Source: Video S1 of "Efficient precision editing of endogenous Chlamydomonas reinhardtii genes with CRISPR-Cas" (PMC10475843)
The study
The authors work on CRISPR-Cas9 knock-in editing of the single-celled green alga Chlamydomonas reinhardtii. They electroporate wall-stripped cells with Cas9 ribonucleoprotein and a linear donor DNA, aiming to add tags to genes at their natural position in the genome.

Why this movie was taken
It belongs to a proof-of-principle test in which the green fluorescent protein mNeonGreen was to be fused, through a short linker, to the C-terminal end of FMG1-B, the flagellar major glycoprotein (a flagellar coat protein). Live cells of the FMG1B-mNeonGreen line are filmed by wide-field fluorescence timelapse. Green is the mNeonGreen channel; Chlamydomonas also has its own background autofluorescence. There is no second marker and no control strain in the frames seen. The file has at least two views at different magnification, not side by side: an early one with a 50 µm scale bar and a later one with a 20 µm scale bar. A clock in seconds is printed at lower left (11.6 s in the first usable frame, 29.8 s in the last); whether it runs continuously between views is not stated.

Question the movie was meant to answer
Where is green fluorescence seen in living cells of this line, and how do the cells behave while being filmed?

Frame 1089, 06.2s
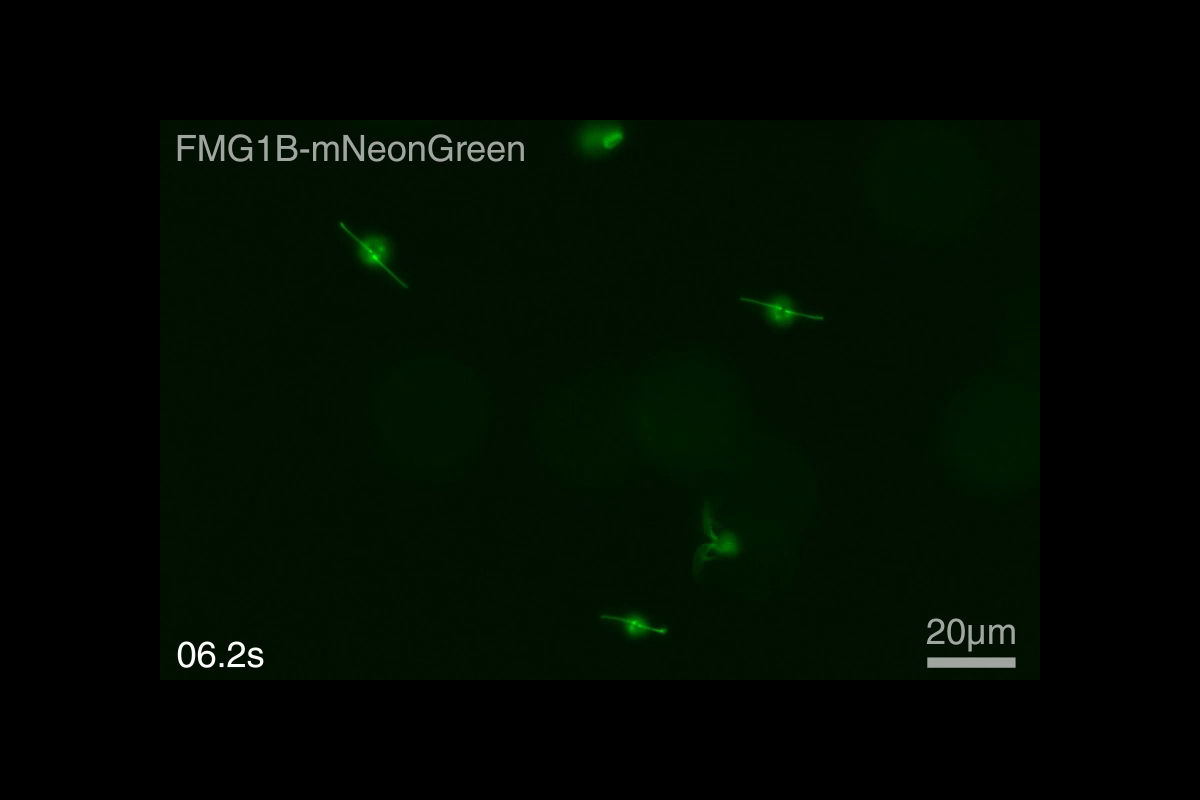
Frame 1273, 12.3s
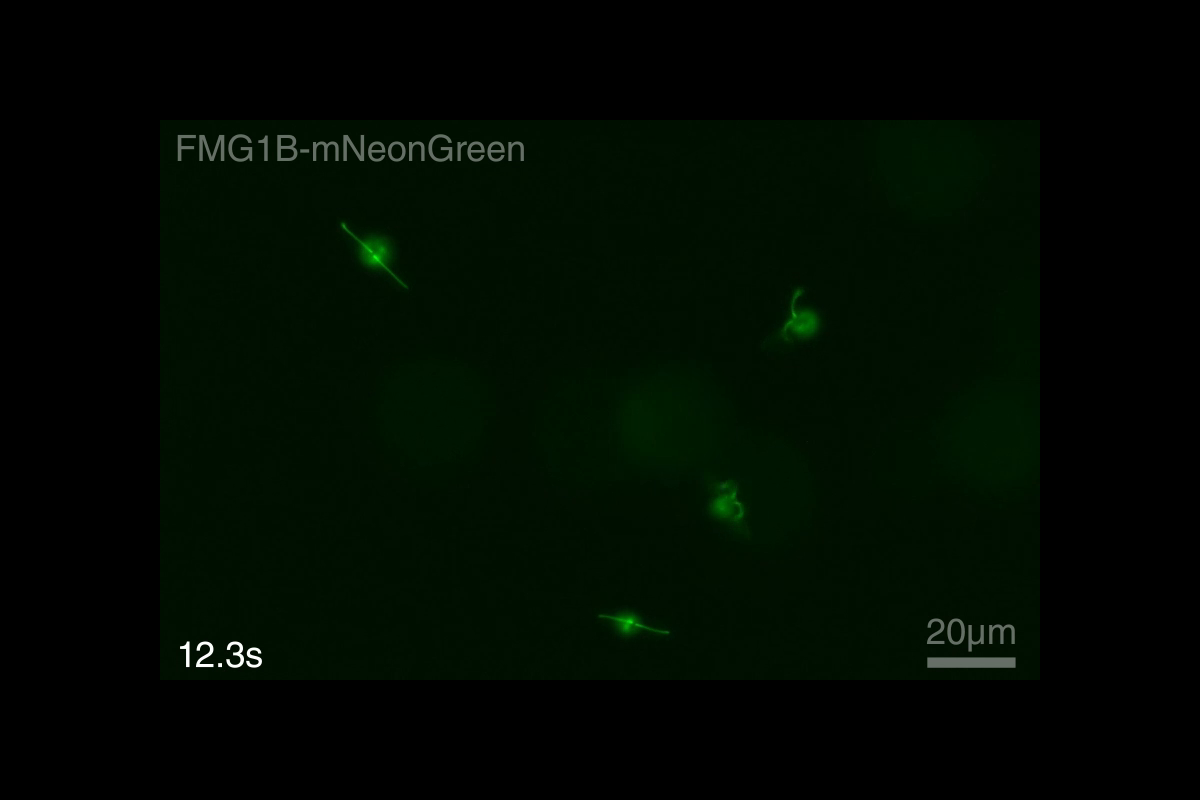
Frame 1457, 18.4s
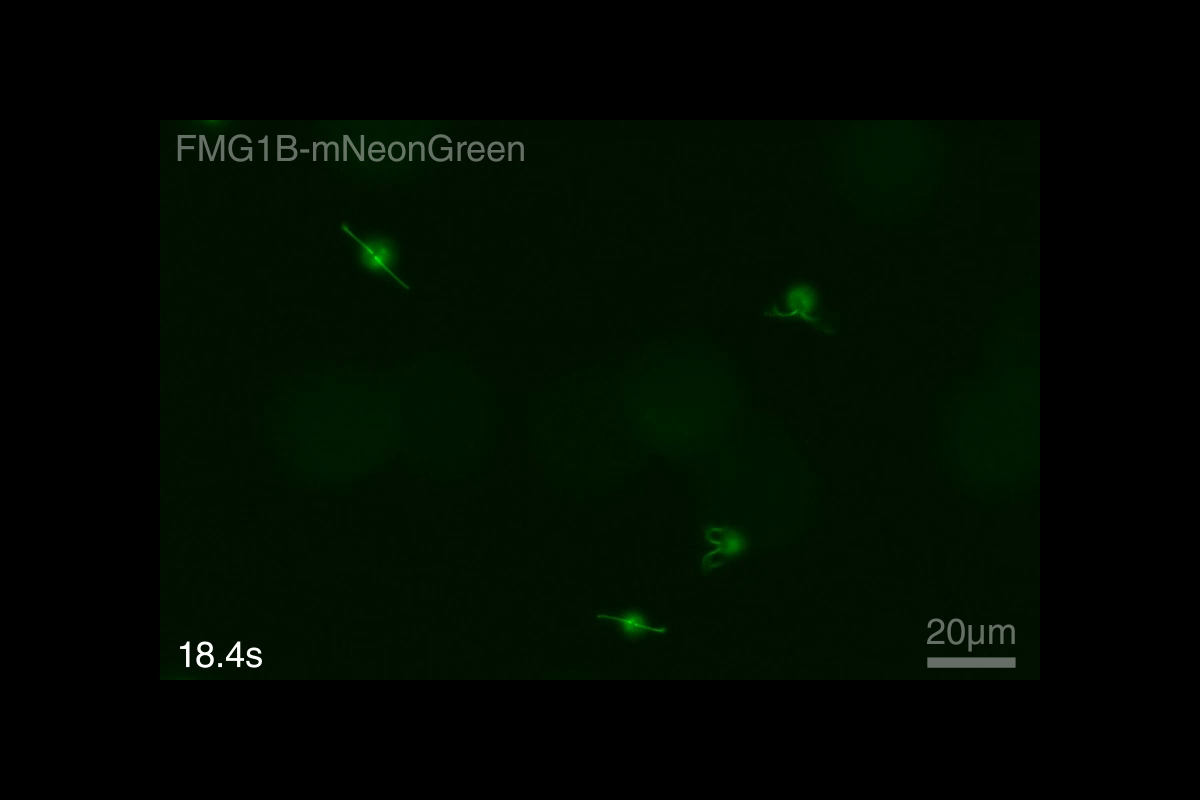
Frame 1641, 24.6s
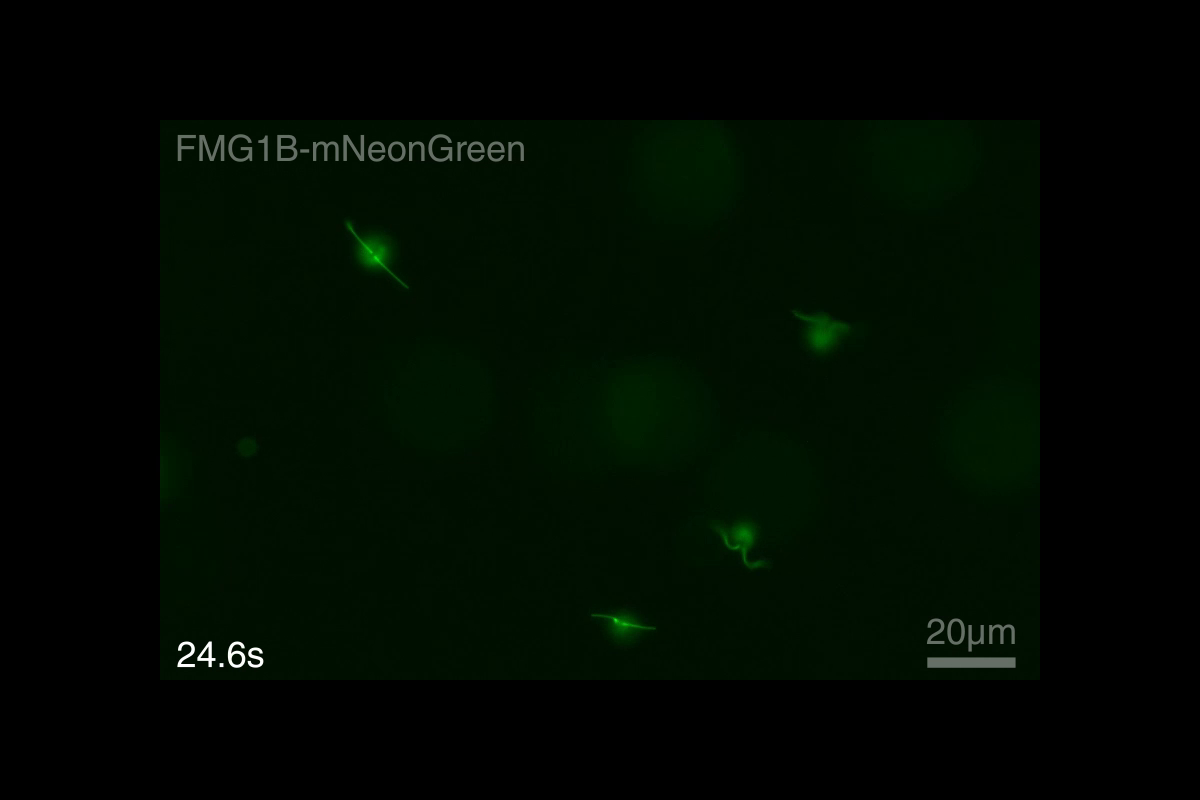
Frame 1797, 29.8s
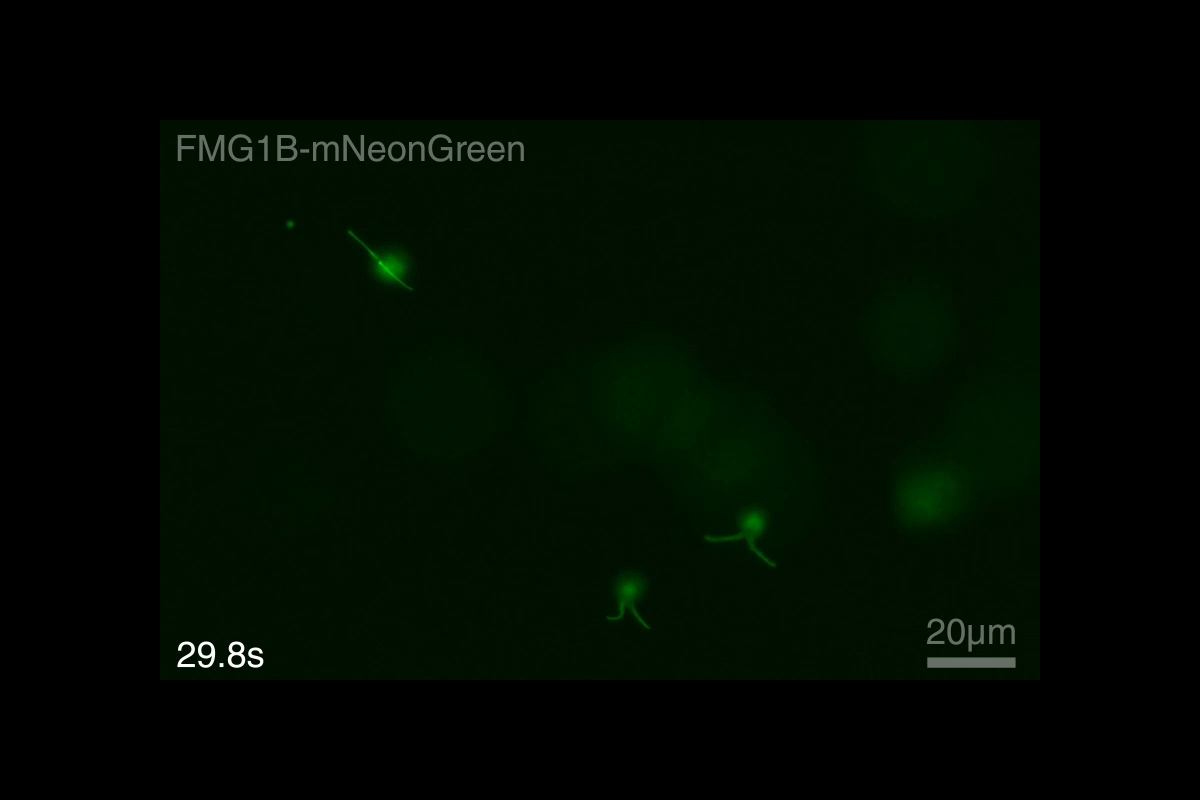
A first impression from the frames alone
After leaving the spread posture, the two flagella may restart beating one at a time. Seen: once the cell gives up the spread posture (about 7.5-8 s), one flagellum stays sharp and only gently curved while the other blurs into a fan, and this repeats in samples at 10.5, 11.9, 14.6, 17.4, 18.7, 20.1 and 21.5 s. From about 24 s both flagella look more blurred or curled, the cell takes a wider arc, and it then swims off. Known: both flagella normally beat together during swimming, and a cell driven by one flagellum spins. Inference: release may be staged, with both quiet on the glass, then one active for about 14 s while the cell spins, then both active and the cell leaves. The notes describe unequal thrust but not a possible recovery sequence. Alternatives: the sharp flagellum still touches the surface along part of its length, or it beats in a plane that hides its blur.

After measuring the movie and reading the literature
One pinned flagellum keeps an alga circling
In one filmed cell (1 of 1), a seeming one-at-a-time restart of its two flagella took place while the quieter flagellum stayed on one fixed spot, first near its base and then by its tip, until the cell swam off.

The tests that would settle this cannot be run here: contact with the glass was not imaged, beat frequency is not resolved, and there is one event in one cell. The one test of cause that I could run came out against simple restraint: while held, the quiet flagellum is slightly sharper, not more blurred, when the held point is farther from the body.

What the first reader saw is real in that cell. It leaves the spread posture at 7.6-7.8 s; from 8.0 s to 22.9 s one flagellum is mostly a sharp curve and the other a fan. The sharp one is always the same, narrower in 99% of 133 frames, while a spread cell and a beating neighbour give symmetric values. The quiet flagellum still hooks at its tip and fans for about two seconds around 15 s.

The order of events (both quiet, one active, both active, departure) holds for this cell. What changes is the setting. The cell turns slowly about one point that moves less than about 0.2 um over three turns and that lies on the base-near part of the quiet flagellum in 133 of 133 frames. Between 22.8 and 23.9 s, as the cell tips, the reach of flagellum beyond the point falls from about 29 to about 4.5 px. The tip then sits on the same point in 40 of 41 frames to 27.8 s, while both flagella bend and the cell circles more widely about the same centre. Afterwards the point is empty (0 of 21) and the cell swims off. So the two-flagellum stage is not yet freedom; it looks like stepwise detachment. Whether the hold quiets the beat, or the flagellum restarts for its own reasons, is untested.

The neighbours set limits. The bottom cell leaves the spread posture without a one-flagellum stage, so the stage is 1 of 2. The third cell circles as slowly, both flagella beating, about a centre no flagellum occupies; a steady centre or slow turning alone therefore proves no tether. The weight rests on the tip staying on the point after 24 s.

The paper describes the movie only as fluorescence in swimming cells; Figure 1I shows labelled cilia and trails on glass, and the supplement has gels, a workflow and sequencing. Dunaliella swaying on adhered flagella before release is the nearest result opened; that adhered Chlamydomonas cilia do not beat is already stated. What remains is a single base-to-tip release.

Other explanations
(a) Staged restart of the two axonemes, independent of the anchor: as the cause of quietness still possible, about 35%. For: asymmetry for 14 s; brief fanning while still anchored; the anchor-distance test does not favour restraint. Against: the change to two-sided bending coincides with the move of the held point to the tip. It cannot explain the fixed occupied point. (b) Blur hidden by beat plane: about 5%; the flagellum is sharp at all headings over 3.2 turns and its blur is visible when it moves. (c) Artefact of splicing, display or bleaching: under 1%; both flagella share each frame and neighbours give the expected symmetric values. (d) Hydrodynamic circling with no anchor: about 10% for 8-23 s taken alone; the third cell, both flagella beating, circles at 0.19-0.27 turns/s about a centre steady to about 1 px that no flagellum occupies (0.9%; best point anywhere 49%). It does not account for the tip staying at the point at 24-27.8 s. The same third cell weakens the speed argument: slow turning (18 times slower than free uni1) also occurs here without a visible anchor. (e) Passing cells trigger the steps: out-of-focus cells come near at 7.5-7.7 s; contact untestable.

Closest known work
Nearest: PMC7582954 (opened, passages): Dunaliella adhered by the principal bends of both flagella, tips moving and body swaying about the pivot, then laser-induced detachment. Same: pivoting on adhered flagella before release. Different: other species, both flagella, laser. PMC12021028 (opened, passages): later work that uses this FMG1B-mNeonGreen line (CC-6012) to build a dual-tagged strain; states that adhered cilia no longer beat; measures detachment under flow, no single-cell sequence in the passages read. PMC3679542 (opened, passages): one flagellum lifted, the other adhered at 60% of gliding reversals; IFT-driven gliding, not beating. PMC12053360 (opened, passages): one-flagellum uni1 cells turn at 4.3 Hz on an anti-adhesion coating. PMC7759384 (opened): adhesion forces. PMC3973360 and PMC7616081 (opened): slips and beat recovery in pipette-held cells. PMC5680276 (abstract only): tethered sperm rotate about the tether. PMC11098555 (abstract; term search gave no match). Left as new: one cell in which the held point passes from base to tip of one flagellum before departure.

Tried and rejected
Anchor distance against sharpness: opposite sign to simple restraint. Fixed orbit centre or slow turning as proof of a tether: rejected, the third cell has both without an occupied centre. Mid-radius width and brightness: contaminated by the body; there the fan side is the brighter in 99% of frames; dropped. Spectral peaks: no reliable frequency at 10 samples/s. Third cell first tracked on background, redone. Wide-view survey: top hits were the scale bar and label, the rest not followed; no repeat claimed. Deposit at the anchor after departure: none seen.

